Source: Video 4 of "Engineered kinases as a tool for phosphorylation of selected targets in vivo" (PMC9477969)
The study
The authors fuse kinase domains to small binders of fluorescent proteins, aiming to direct phosphorylation to a chosen tagged protein, and test these tools in living Drosophila embryos.

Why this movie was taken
To compare an engineered Rok kinase with existing myosin II-activating tools during dorsal closure, when the lateral epidermis from both sides normally converges at the dorsal midline over the amnioserosa. Dorsal views of embryos glued to a coverslip. Green: Sqh::GFP, tagged myosin II regulatory light chain. Magenta: mCherry-nls, nuclei of the engrailed-Gal4 domain (posterior part of each epidermal segment), where the tool is also expressed. Top left: N-Rok::vhhGFP4 (Rok kinase domain plus GFP nanobody). Top right: Rok-cat-T2A; bottom left: Rok-CAT-3.1 (both constitutively active Rok without a binder). Bottom right: ctMLCK (constitutively active chicken myosin light-chain kinase); this panel is blank in the last frame. There is no panel without an activator. One frame every 5 min, clock 0 to 285 min; scale bars 50 µm.

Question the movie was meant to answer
How do the epidermis, Sqh::GFP distribution and dorsal closure behave with each tool, and do the four differ?

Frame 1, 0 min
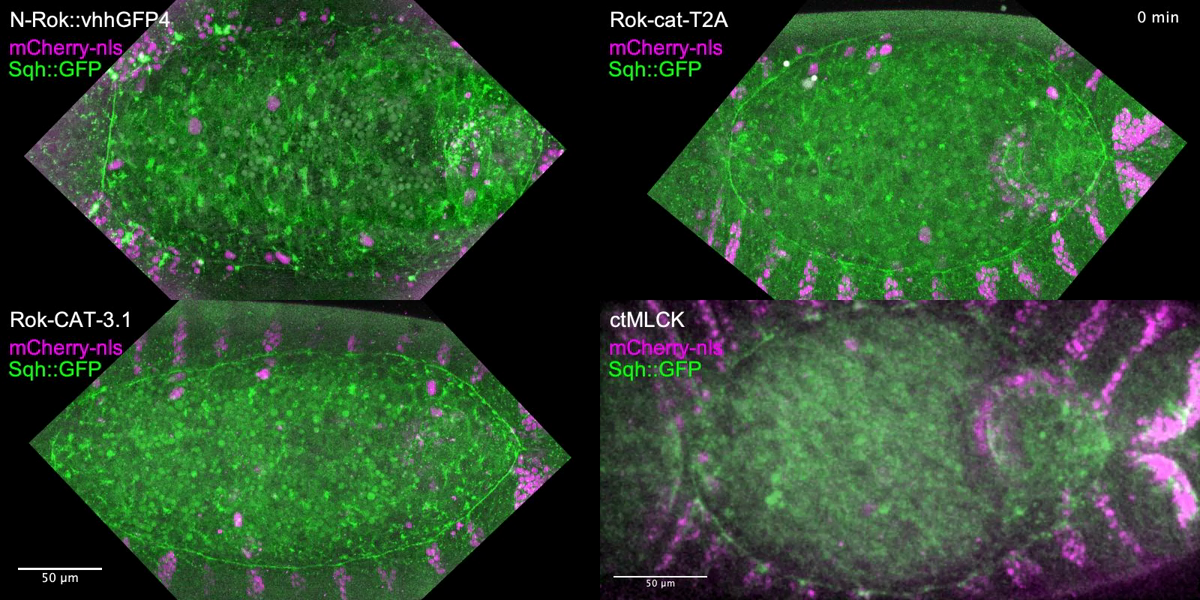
During dorsal closure, two lateral epidermal sheets are drawn over the amnioserosa, a thin epithelium covering the dorsal gap. In wild-type embryos, pulsed apical contraction of amnioserosa cells, a supracellular actomyosin cable along the epidermal leading edge and zippering at the canthi share this work. Rok and MLCK promote myosin II contractility by phosphorylating its regulatory light chain, Sqh. Here activators are driven mainly in engrailed stripes, leaving the intervening epidermal cells as internal neighbours. A few large mCherry nuclei also lie over the amnioserosa, so some of its cells probably carry the tool too. The test is whether tethering Rok to Sqh::GFP disturbs tissue mechanics more than untethered active kinases.

All four embryos still have a wide-open dorsal gap. In both untethered Rok embryos, the leading edge carries a fine, nearly continuous Sqh::GFP cable, and the mCherry nuclei form orderly segmental stripes. The ctMLCK epidermis also keeps its stripes, though its blurrier Sqh::GFP makes cable integrity harder to judge.

The N-Rok::vhhGFP4 epidermis is already abnormal: mCherry-positive cells are scattered or clumped near the margin, with bright Sqh::GFP accumulations, and the cable is clear mainly at the anterior end. Excess contractility has probably pulled these cells out of their stripes before filming began, although cell loss or death could contribute. Without an activator-free panel, mild effects of the other tools cannot be excluded.

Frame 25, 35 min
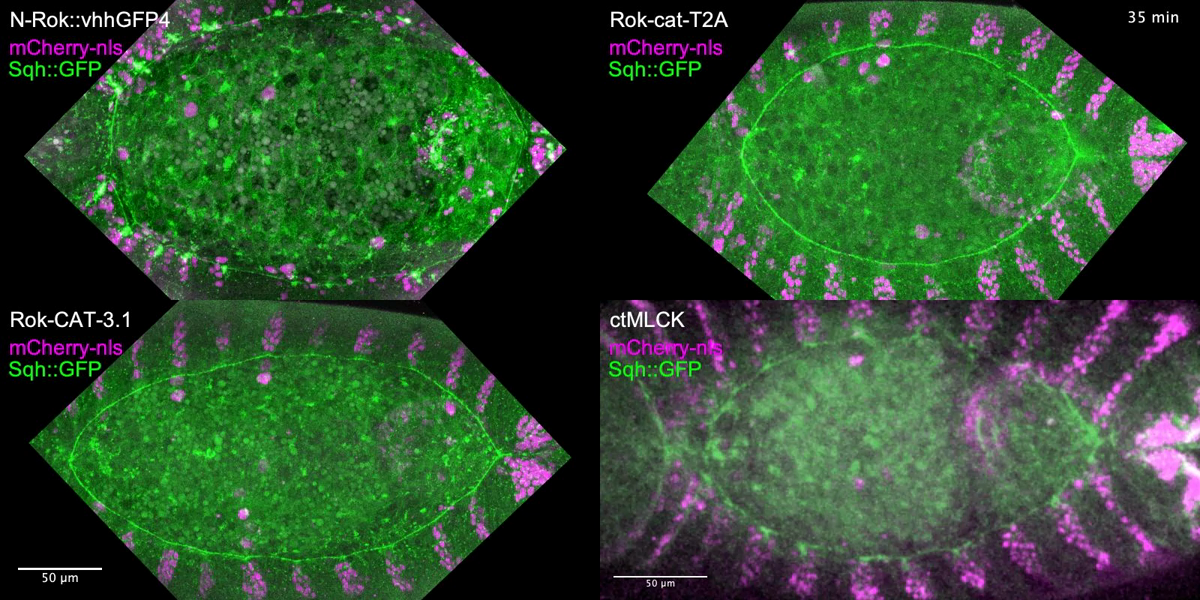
Closure is advancing in the untethered Rok embryos: the epidermal sheets converge and their canthi draw inward, so the amnioserosa's exposed area shrinks mainly along the head-to-tail axis. In Rok-cat-T2A, Sqh::GFP becomes brighter and smoother along the leading edge, and a focus builds at the posterior canthus as it sharpens into a V. This fits rising cable tension and the start of zippering, although part of the brightening may be the margin coming into focus. Rok-CAT-3.1 behaves similarly, with intact stripes.

The ctMLCK epidermis closes differently: its flanks converge by roughly a sixth, more than in the other embryos, while its posterior canthus sharpens to a point. Its now more visible cable looks patchy.

In N-Rok::vhhGFP4, the canthi move in slightly while the flanks barely converge. A thin cable can now be followed along much of the margin. Beside it, mCherry-positive cells stay scattered among bright Sqh::GFP clumps, probably hypercontracted epidermal cells; no junction marker shows whether they keep normal contacts. Whether they will block closure is still open.

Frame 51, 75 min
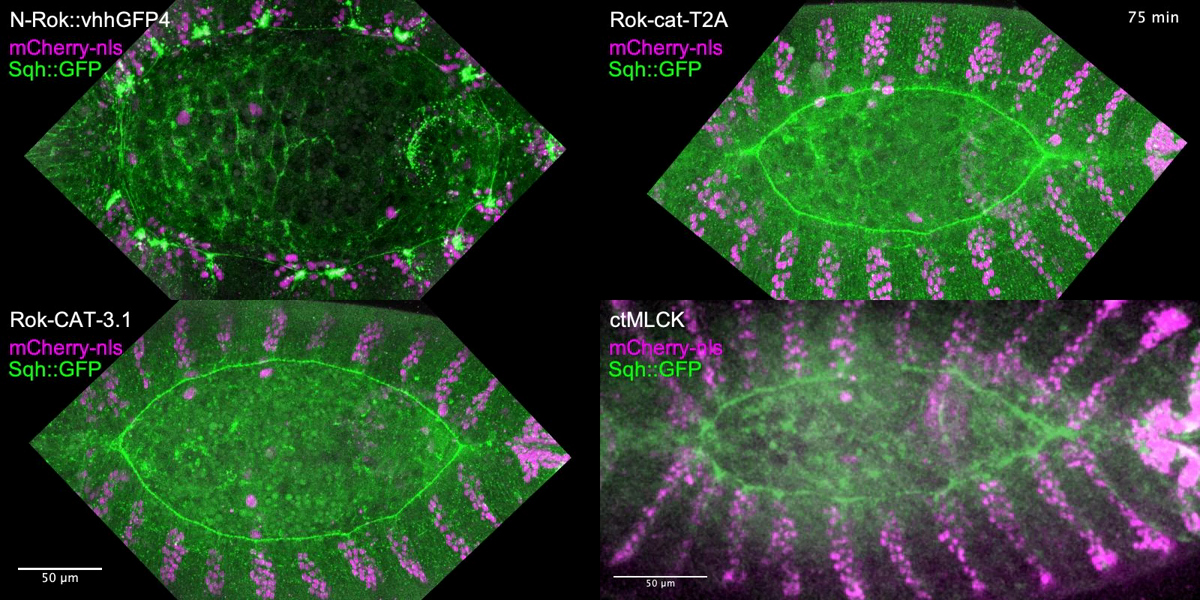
The Rok-cat-T2A, Rok-CAT-3.1 and ctMLCK epidermes keep closing. Flank convergence now contributes strongly, narrowing the Rok-cat-T2A gap by about a third and the ctMLCK gap by more than two-fifths, while Rok-CAT-3.1 narrows less but draws both canthi inward. Their stripes stay ordered, and the ctMLCK cable now looks more continuous, so its earlier patchiness may have been partly focus.

In N-Rok::vhhGFP4, the posterior margin moves inward but the flanks lag well behind. Sqh::GFP gathers into larger star-shaped foci ringed by mCherry nuclei at intervals along the leading edge. This suggests the engrailed cells are constricting into clusters, with tethered Rok activating the very myosin it binds. In related work, recruiting Rok to fluorescently tagged Sqh with light also makes phospho-Sqh-rich foci, although nanobody binding itself can brighten the tag (PMC12135000). The cable runs straight between foci and bends at them, as if they were local anchors under tension, probably resisting advance.

The amnioserosa's abrupt late dimming accompanies loss of the yolk signal, so a focal shift is likelier than myosin loss.

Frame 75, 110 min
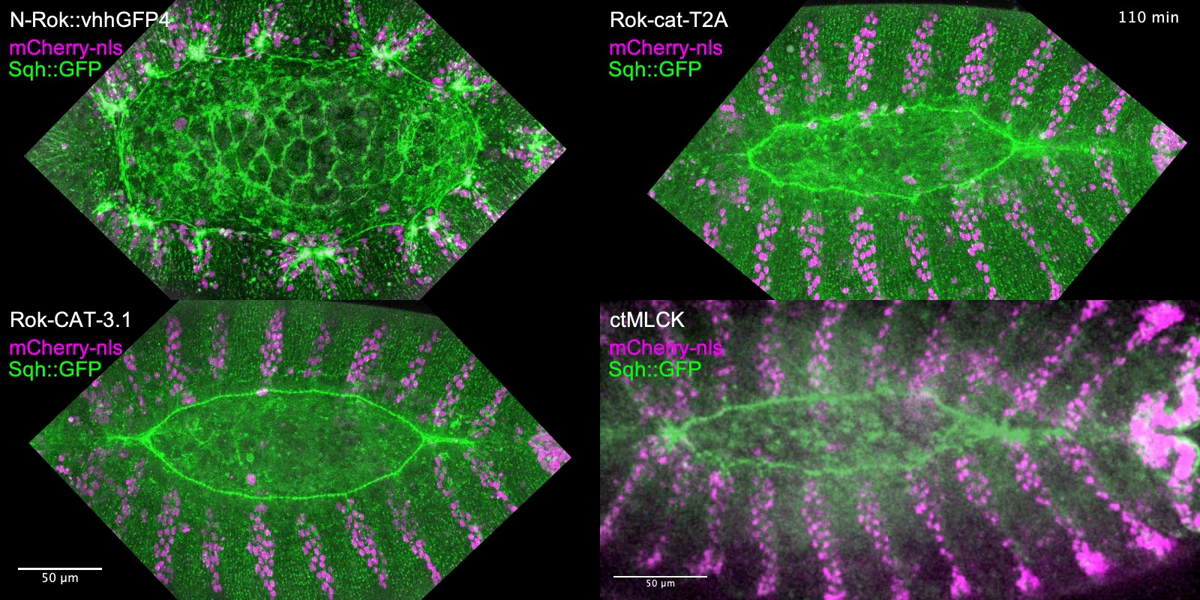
The Rok-cat-T2A, Rok-CAT-3.1 and ctMLCK embryos now close by flank convergence plus zippering: each gap narrows by roughly a third or more, and Sqh::GFP-rich midline seams extend behind the posterior canthi. Rok-CAT-3.1 also zips at its anterior canthus, whereas the Rok-cat-T2A anterior end stays blunt. Their stripes remain orderly.

In N-Rok::vhhGFP4, the flanks have begun to converge, narrowing the gap by perhaps a fifth, so the foci slow closure rather than block it so far. The margin does not advance evenly: it dips outward at several Sqh::GFP foci, with taut cable between them, which supports the local-anchor idea. mCherry nuclei now fan out radially from the larger foci, suggesting that constricting engrailed cells pull the epidermis behind them inward, although flank movement also brings more of each stripe into view.

Sqh::GFP outlines amnioserosa cells again, supporting a focal shift as the cause of the earlier dimming. Their still-broad central apices suggest constriction is far from complete.

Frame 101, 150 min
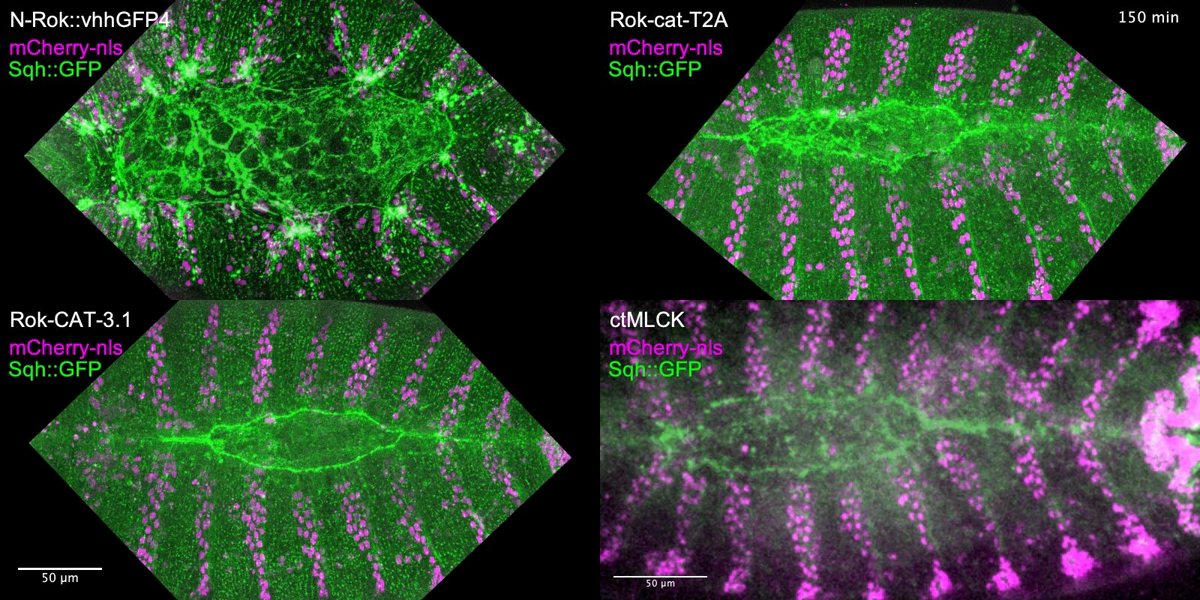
The N-Rok::vhhGFP4 epidermis is now converging in earnest: its gap narrows by roughly a quarter, a distance close to that in Rok-CAT-3.1, so the foci delay closure without having stopped it. What it still lacks is zippering: the posterior end moves inward and narrows, but no seam forms behind it. The Sqh::GFP foci persist and move inward with the margin, with nuclei still fanned around them.

Its amnioserosa changes most. Even polygons give way to thick Sqh::GFP cords around unequal, partly collapsed apices, so contraction is probably uneven. The cause is unclear: late contraction, altered pull from the epidermis or tissue damage could each contribute, and so could the tool itself, because a few large mCherry nuclei mark driver-active cells within this tissue.

Rok-CAT-3.1 zips at both canthi; Rok-cat-T2A now also forms an anterior seam, around a dense, Sqh::GFP-rich amnioserosa. The ctMLCK epidermis zips posteriorly, but its flanks barely converge and its cable turns patchy; blur leaves real cable weakening uncertain.

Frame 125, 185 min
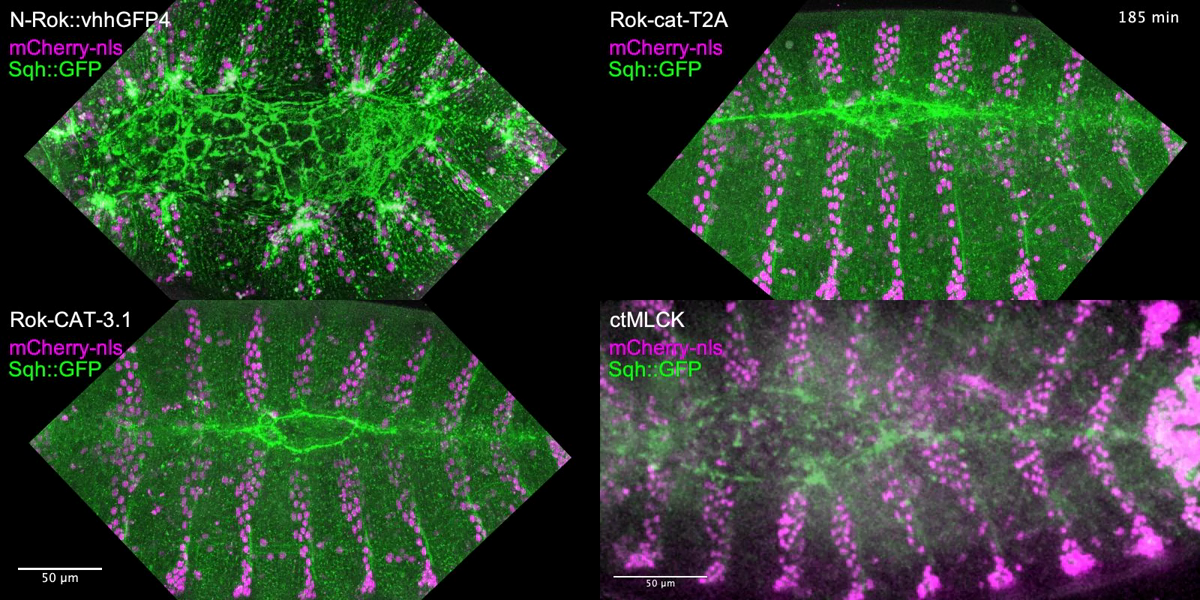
In N-Rok::vhhGFP4, closure slows sharply: the flanks gain only about a tenth more ground and no seam forms. Its amnioserosa first reorganises, with central apices rounding inside thick Sqh::GFP rings by 165-170 min while posterior cells stay a dense meshwork. By 180-185 min these rings fragment, and along one flank the cable and adjoining cords fade between two foci, leaving a dark strip where a few rounded cells carry both markers. The amnioserosa has probably begun to detach from, or tear beside, an epidermis that is pulled unevenly, though a local dip out of focus could look similar.

The Rok-cat-T2A epidermis is almost closed, with seams advancing from both canthi and engrailed stripes meeting their partners across the midline. Rok-CAT-3.1 follows, zipping mostly from its anterior canthus.

The ctMLCK epidermis now nearly stalls: its flanks stay apart and its posterior canthus creeps forward by only some 10-15 µm. Its cable breaks into flank segments while Sqh::GFP condenses into a star-shaped focus on one flank, joined to the posterior canthus by a single remaining arm. The cable may be failing, or contracting locally into clumps; no stripe disorder accompanies the focus, and blur limits the choice.

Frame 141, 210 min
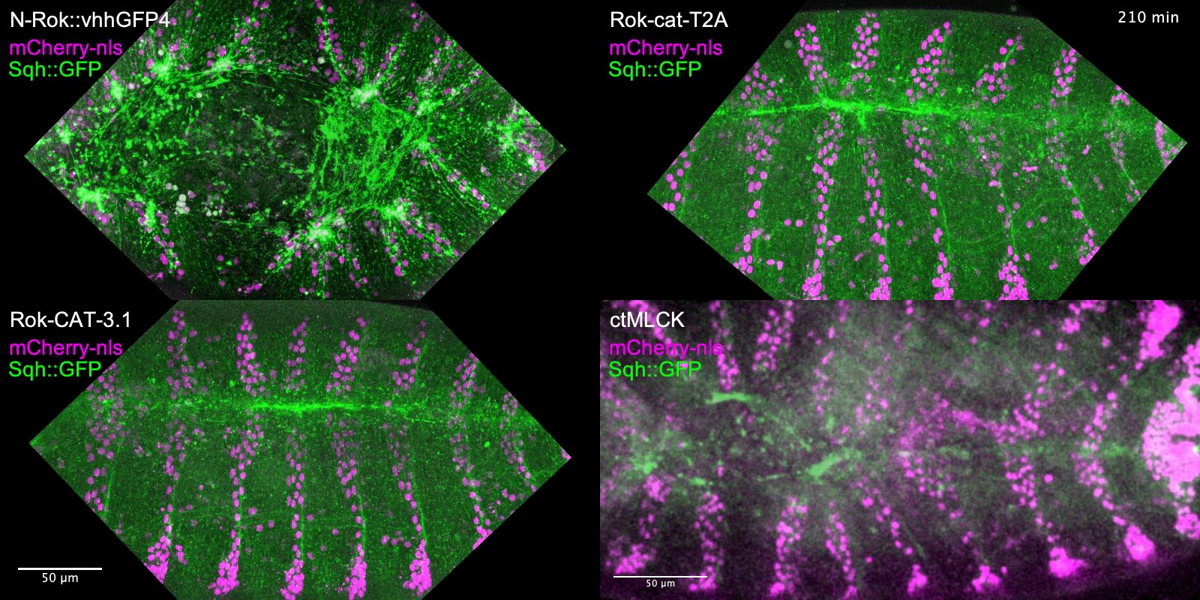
The amnioserosa in N-Rok::vhhGFP4 now fails as a sheet. The dark strip beside one flank widens into the central amnioserosa by 195 min and spans most of the gap by 205 min, while Sqh::GFP rings snap into strands and puncta. That progression makes my focal-dip alternative unlikely. The posterior remnant gathers into a dense, still contractile-looking meshwork, and the anterior one breaks into dots, probably dying or detaching cells. As the hole opens, the flanks recoil anteriorly: the foci facing each other there move about a fifth farther apart, from roughly 195 min, and foci bordering the hole also part along the head-to-tail axis. The pair at the hole's posterior edge simply stops converging. This is expected if the amnioserosa that linked the flanks has given way. Uneven pulling by the hypercontracted engrailed clusters probably tore it, though earlier weakness of the amnioserosa is possible.

The untethered Rok embryos finish: Rok-CAT-3.1 collapses its opening from an eye to a seam between 195 and 205 min, and Rok-cat-T2A closes over similar times, with stripes still ordered.

The ctMLCK epidermis remains open, its anterior flanks some 45 µm apart. Its remaining cable shortens into compact, bright Sqh::GFP bars, which favours a real break-up of the cable with local contraction, though blur persists.

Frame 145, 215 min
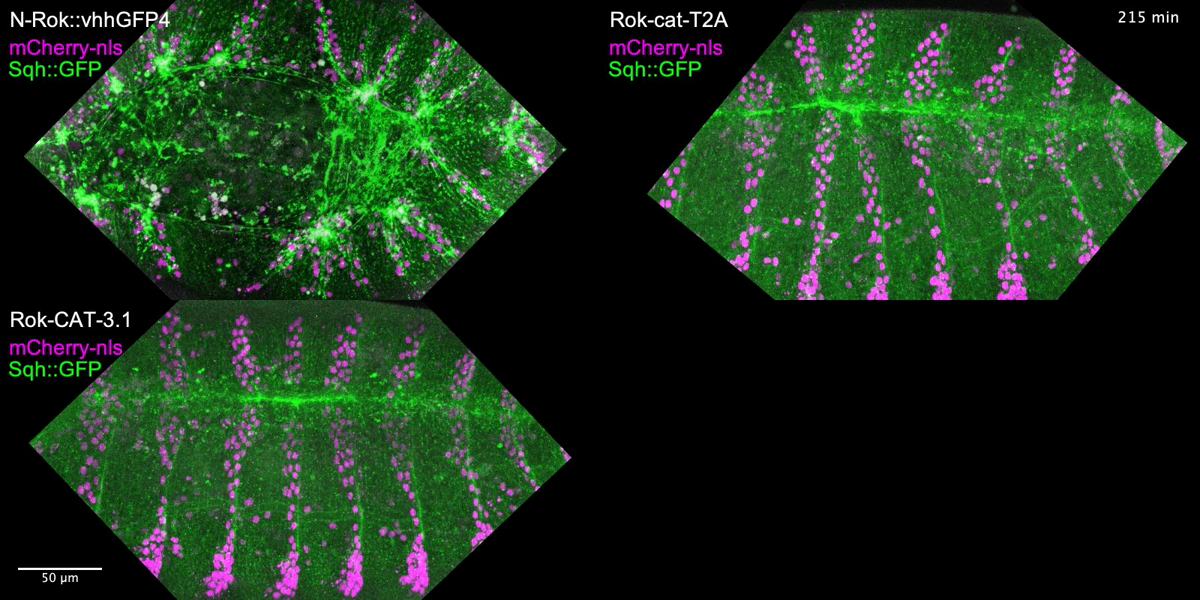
The N-Rok::vhhGFP4 embryo now holds an open gap that is still widening at its anterior end. The torn amnioserosa leaves only loose Sqh::GFP strands and puncta across the centre. The anterior foci slide about 3 µm farther outward on each flank in 5 min, whereas the pair at the hole's posterior edge, still joined by the amnioserosa remnant, barely moves. That contrast fits an anterior epidermis recoiling where its link is lost. A thin cable still spans both flanks between foci, so the leading edge has not lost all its myosin. Without an intact amnioserosa to pull it inward or a canthus to zip from, cable tension alone is probably not enough.

In the untethered Rok embryos, the midline seams stay closed and the stripes stay ordered. In Rok-CAT-3.1 the brightest Sqh::GFP stretch shortens, perhaps as the cable begins to disassemble after the sheets meet, though one interval cannot establish that.

The ctMLCK recording ends here, with its gap last seen open at 210 min; whether it would have closed later is unknown.

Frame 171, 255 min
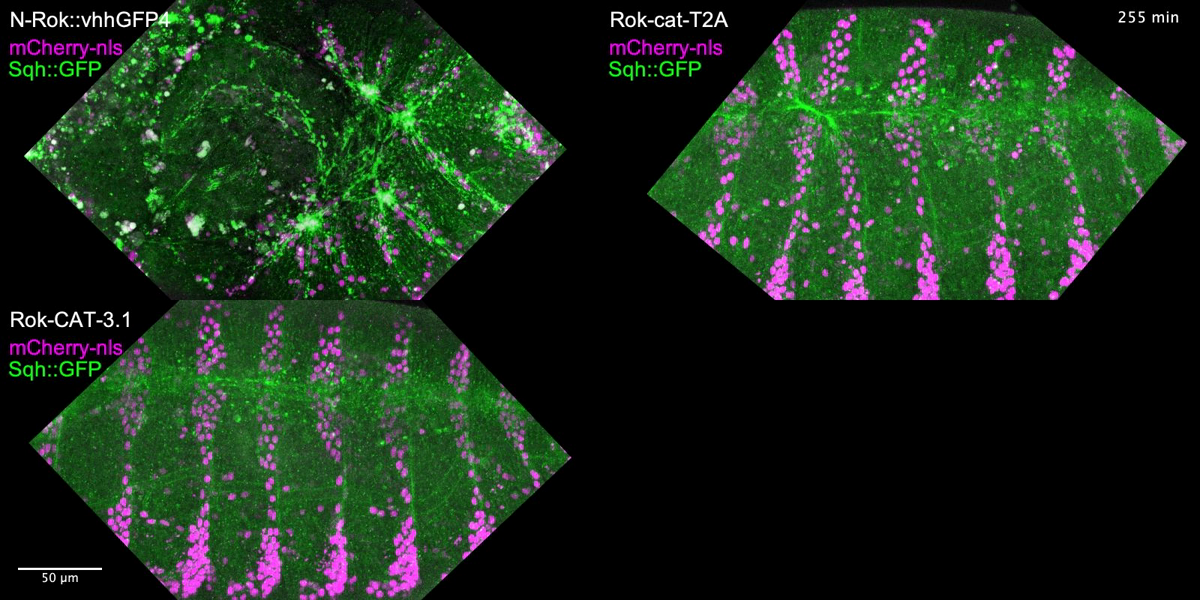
The N-Rok::vhhGFP4 embryo now behaves as two regions. Anteriorly, the epidermis keeps recoiling: facing foci move apart by about a further fifth by 240 min, until they reach the edge of view, and they and the flank cables break into rounded clumps. The cable seen at 215 min therefore did not hold, although part of its loss is retreat out of sight. Clumps carrying both Sqh::GFP and mCherry gather there, probably dying engrailed cells or debris, perhaps engulfed by hemocytes. Curved Sqh::GFP strands keep shifting within the opening, perhaps over exposed gut or yolk. Posteriorly, the amnioserosa remnant shrinks and thins into taut cords between foci. The second pair of foci from the hole comes about a fifth closer, while the pair at its edge stays apart. The remnant thus still seems to draw the flanks together, but only locally.

In Rok-CAT-3.1, the seam fades steadily while stripes stay ordered, supporting cable disassembly after fusion. Rok-cat-T2A also loses Sqh::GFP posteriorly, but keeps a bright oblique streak anteriorly where stripes pinch inward, suggesting lingering local contraction.

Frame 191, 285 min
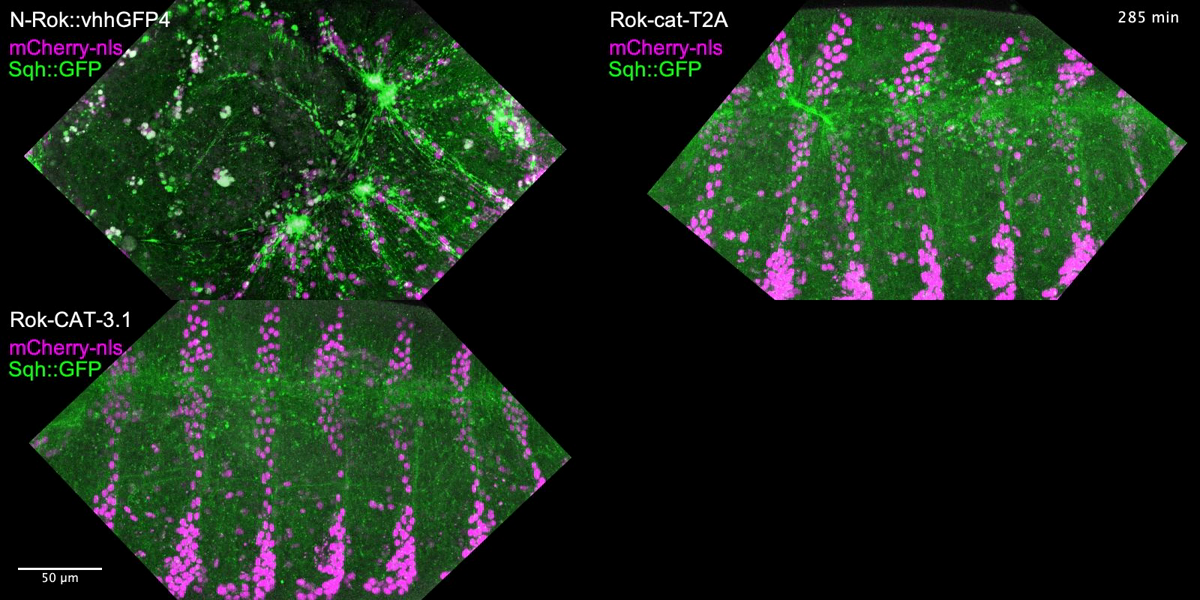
The N-Rok::vhhGFP4 embryo ends the recording unclosed, and the last amnioserosa link across its posterior gap is failing. Its dense Sqh::GFP cords thin to a few strands, and both posterior pairs of foci move apart, the pair at the hole's edge by about a seventh and the second pair, which had been converging, by nearly a fifth, mostly in the last 10 min. The earlier local drawing-together was therefore temporary; the flanks probably recoil as the cords break. Along one flank, two neighbouring foci steadily approach until they nearly merge, so contractility persists but gathers the epidermis along its own margin, where it cannot close the gap. Nuclei stay fanned around the foci, while anterior clumps carrying both markers persist.

In Rok-CAT-3.1 the seam dissolves into a diffuse midline band. Rok-cat-T2A loses its posterior seam too, but its anterior streak only shortens, with stripes still pinched there. Both untethered Rok tools thus permit closure, whereas tethered Rok clusters cells and precedes tearing. Single embryos without a control limit this comparison, and ctMLCK's outcome remains unknown.

